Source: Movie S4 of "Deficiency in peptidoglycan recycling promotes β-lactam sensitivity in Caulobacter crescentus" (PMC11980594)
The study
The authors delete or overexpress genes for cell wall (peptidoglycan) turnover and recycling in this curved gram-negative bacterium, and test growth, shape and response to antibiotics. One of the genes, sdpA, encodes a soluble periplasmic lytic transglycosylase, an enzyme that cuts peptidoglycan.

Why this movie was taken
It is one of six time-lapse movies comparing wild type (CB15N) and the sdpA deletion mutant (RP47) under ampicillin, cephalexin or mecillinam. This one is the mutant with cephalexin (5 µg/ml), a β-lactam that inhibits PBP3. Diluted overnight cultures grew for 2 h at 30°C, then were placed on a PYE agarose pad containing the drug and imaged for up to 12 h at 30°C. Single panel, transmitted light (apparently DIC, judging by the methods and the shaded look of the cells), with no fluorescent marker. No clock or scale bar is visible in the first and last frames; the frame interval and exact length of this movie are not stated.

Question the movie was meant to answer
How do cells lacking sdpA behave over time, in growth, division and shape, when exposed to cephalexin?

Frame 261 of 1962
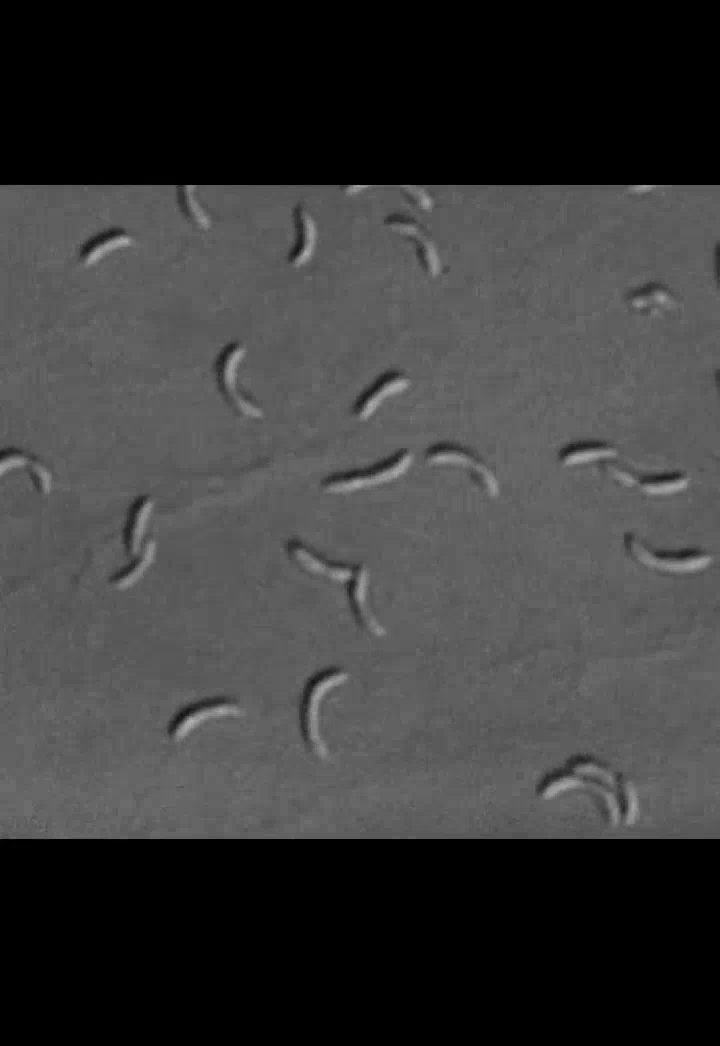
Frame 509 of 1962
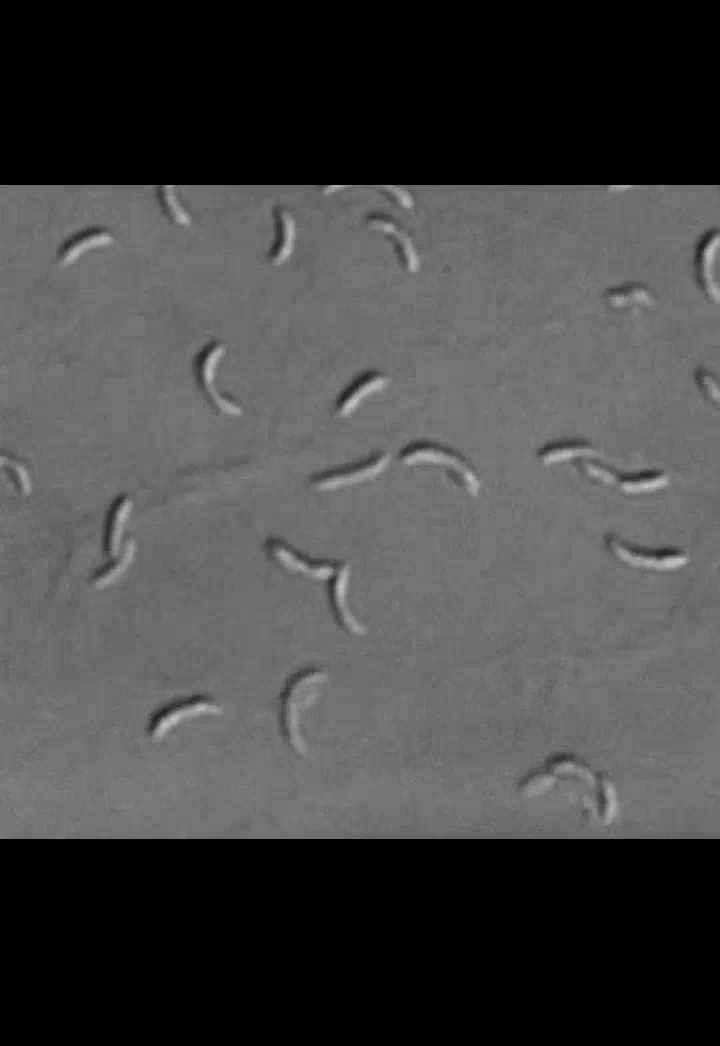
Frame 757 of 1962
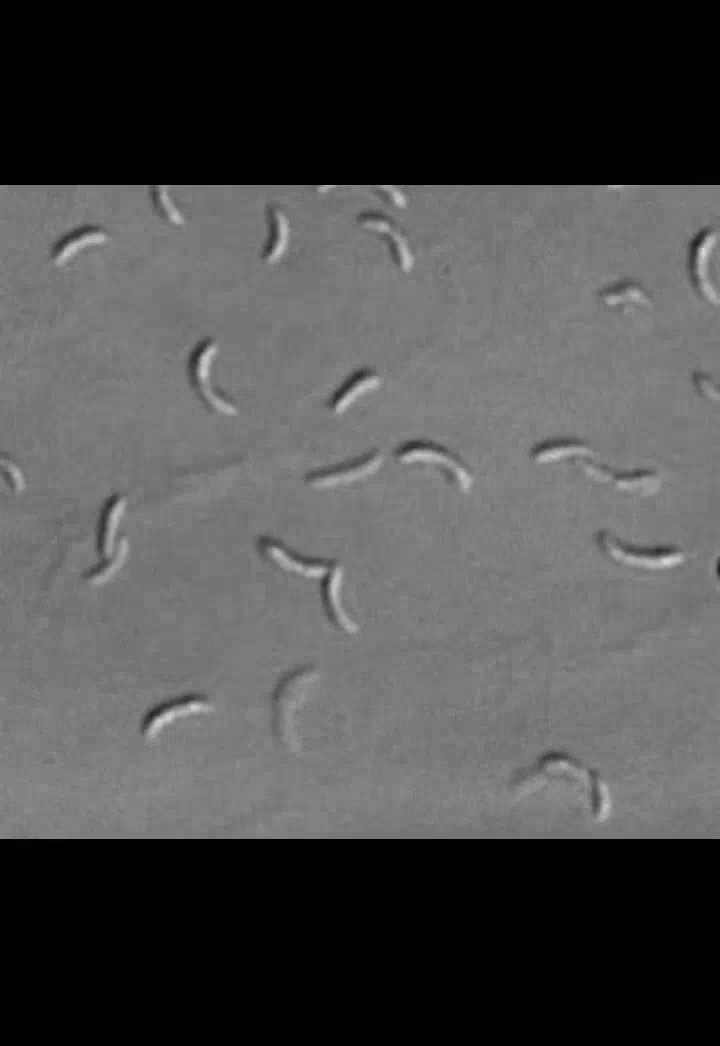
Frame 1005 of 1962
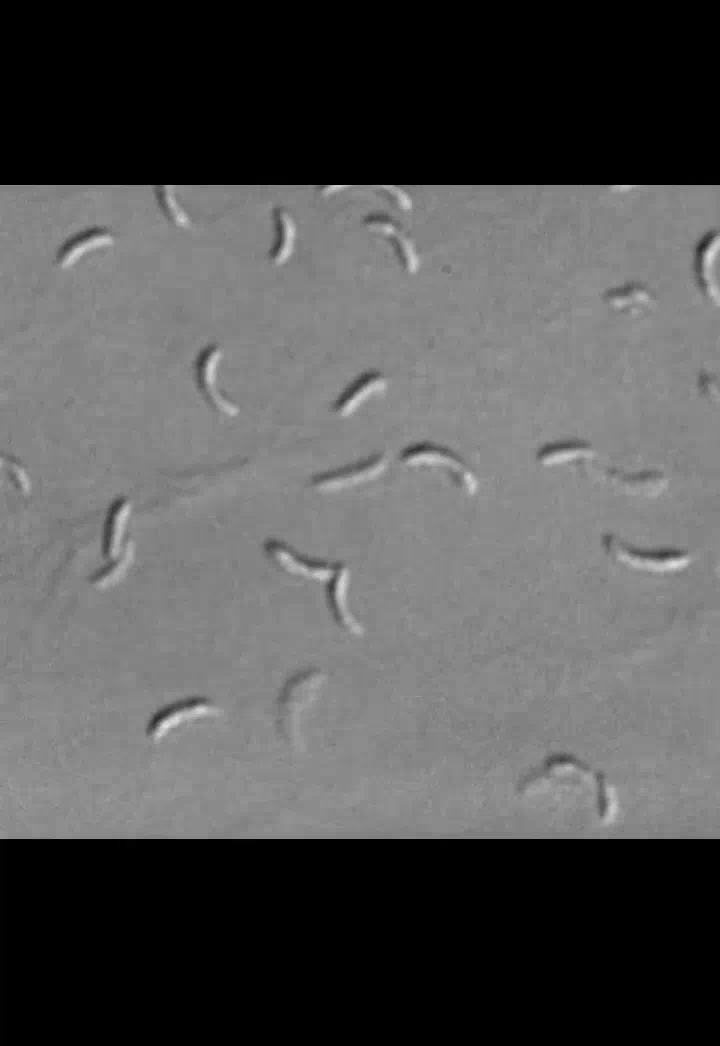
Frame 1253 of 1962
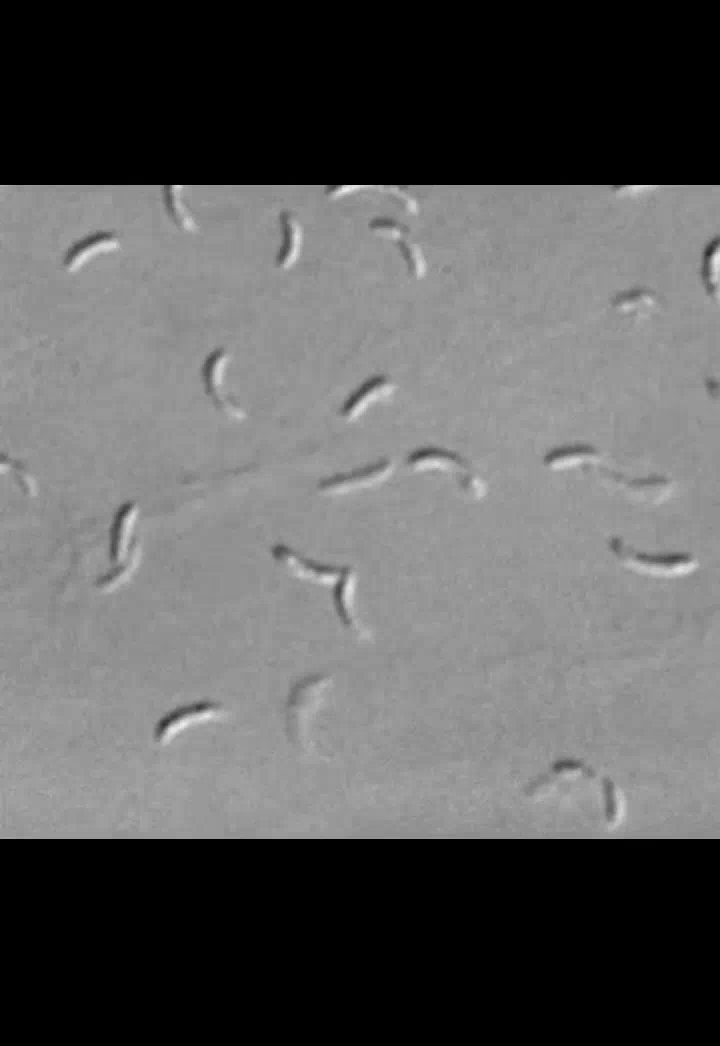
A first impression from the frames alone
Mutant cells stop elongating before they filament, although the drug is expected to block mainly septal synthesis. The frames show most measured crescents lengthening by about 12 to 25% by frame 261, then keeping their length to the end, with no visible division and no long filament. A PBP3 block alone is expected to stop division while elongation continues, and my notes on the matching wild-type movie describe long filaments. I infer that without SdpA the elongation machinery also stalls, perhaps because uncut or uncrosslinked strands build up, because a stress response stops growth, or because cephalexin reaches further targets. The pad itself is an alternative cause.

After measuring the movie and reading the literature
Mutant cells briefly grow, stall, some burst
In one movie of Caulobacter cells lacking the wall-cutting enzyme SdpA under cephalexin, seven of nine tracked cells lengthened by about a quarter and none became a filament, and three of nine later lost contrast or collapsed, a halt the authors already report.

Missing first: there is no untreated mutant, no mixed-strain pad and no replicate, and no measure of wall synthesis under cephalexin. The cause of the halt is therefore untested.

What is seen is a growth halt without filaments. Of nine single mutant cells tracked, none filamented or visibly divided; seven reached 1.25-1.34 of starting length and two only 1.10-1.13, mostly by frames 225-300 of 1962. With the same method, two of two single wild-type cells under cephalexin doubled or more.

Some measurements cut against the tidy version. A few mutant cells gain slightly later; five of nine end below their peak length; one swells into a ghost and one collapses late. Only three of nine show lysis-like loss of contrast, so lysis is not general within this file. Wild type also flattens late in its own movie, which keeps a pad contribution open.

Across the other movies, the mutant grows on in ampicillin but halts and partly lyses in mecillinam. These are whole-field totals from one pad each, inflated by cells entering view. They show that the strain can grow on a pad; they do not replace the missing untreated control.

The interpretation is partly supported. Elongation ends early in these mutant cells and not in the wild-type cells, but a stall of the elongation machinery from uncut strands is untested. The premise is also too narrow, because in Caulobacter cephalexin blocks PBP3 and some bifunctional PBPs. The simplest account, inferred at about 65%, is general hypersensitivity, in line with the reported cephalexin sensitivity and its rescue by sdpA.

The finding is in the source paper: mutant cells under cephalexin 'initially grew slowly for 3 h, followed by growth cessation and eventual lysis'. Fig 4ii appears to show a cell from this movie. What remains new is only per-cell numbers. Fig S3, a liquid-culture comparison, could not be opened. Related sensitivity after loss of lytic transglycosylases is known in other bacteria, with Shewanella as a counterexample (abstracts).

A caution on time: the figure's 10-12 h panels resemble frames 501-601, matched by eye, so two-thirds of the file may lie past the stated 12 h, or figure and file use different clocks. A shared interval is not given.

Verdict: a real but already reported observation, with an open mechanism.

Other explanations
1. Specific stall of the elongation machinery through build-up of uncut, uncrosslinked strands. For: the source shows diffuse, multiple HADA bands in the mutant under ampicillin. Against: that is another drug; no such measurement under cephalexin; the mutant elongates under ampicillin. About 10%.
2. Pad, light or nutrient failure. For: wild type + cephalexin flattens (skeleton 6423 to 6362, frames 865-1057); no untreated pad. Against: wild type first at least doubles; contrast loss is cell by cell. About 17%.
3. Playback, focus or codec artefact. Against: drift, refocus jumps and single-cell fading continue to the end, so the image is not frozen. About 3% for the halt; the hour scale is uncertain.
4. Loss of BlaA activity. A later study found BlaA level and activity unchanged in recycling mutants, but did not test the sdpA mutant there. About 5%.

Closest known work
Nearest: PMC11980594, the source (passages opened). Same strain, drug, movie and result; all that is left as new is the per-cell lengths and counts. PMC13046382 (eLife 2026; passages opened): sdpA mutant highly ampicillin-sensitive and not filamentous without drug; cephalexin blocks PBP3 and some bifunctional PBPs; differs in having no sdpA + cephalexin time-lapse in the passages read. PMC10336132 (passages opened): DipM stimulates SdpA (abstract); no cephalexin hit. Abstracts only: PMC12318466 (E. coli slt, mltG), PMC4694138 (Pseudomonas), PMC4647113 (Campylobacter): lytic transglycosylase loss or disruption raises beta-lactam sensitivity; PMC5786531 (Shewanella): the opposite. Zielinska et al. 2017 is known only through its citation in PMC13046382.

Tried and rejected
Skeletons fragmented d and g and merged f with g around frames 381-461; ratios outside 0.8-1.6 were filtered, and d's fragmented values at 241-361 (0.89-0.91) disregarded. In a check an earlier threshold fragmented d, g and the pair and was replaced. The main-movie whole-field skeleton (1052, 1438, 1183) tracks contrast and debris and is not used as growth. Focus or keyframe artefact for the 481-501 contrast loss was rejected because neighbours did not change; an acquisition gap was not. Growth rate per hour or per source image was not calculated, so 'slower than wild type' before the halt is untested.

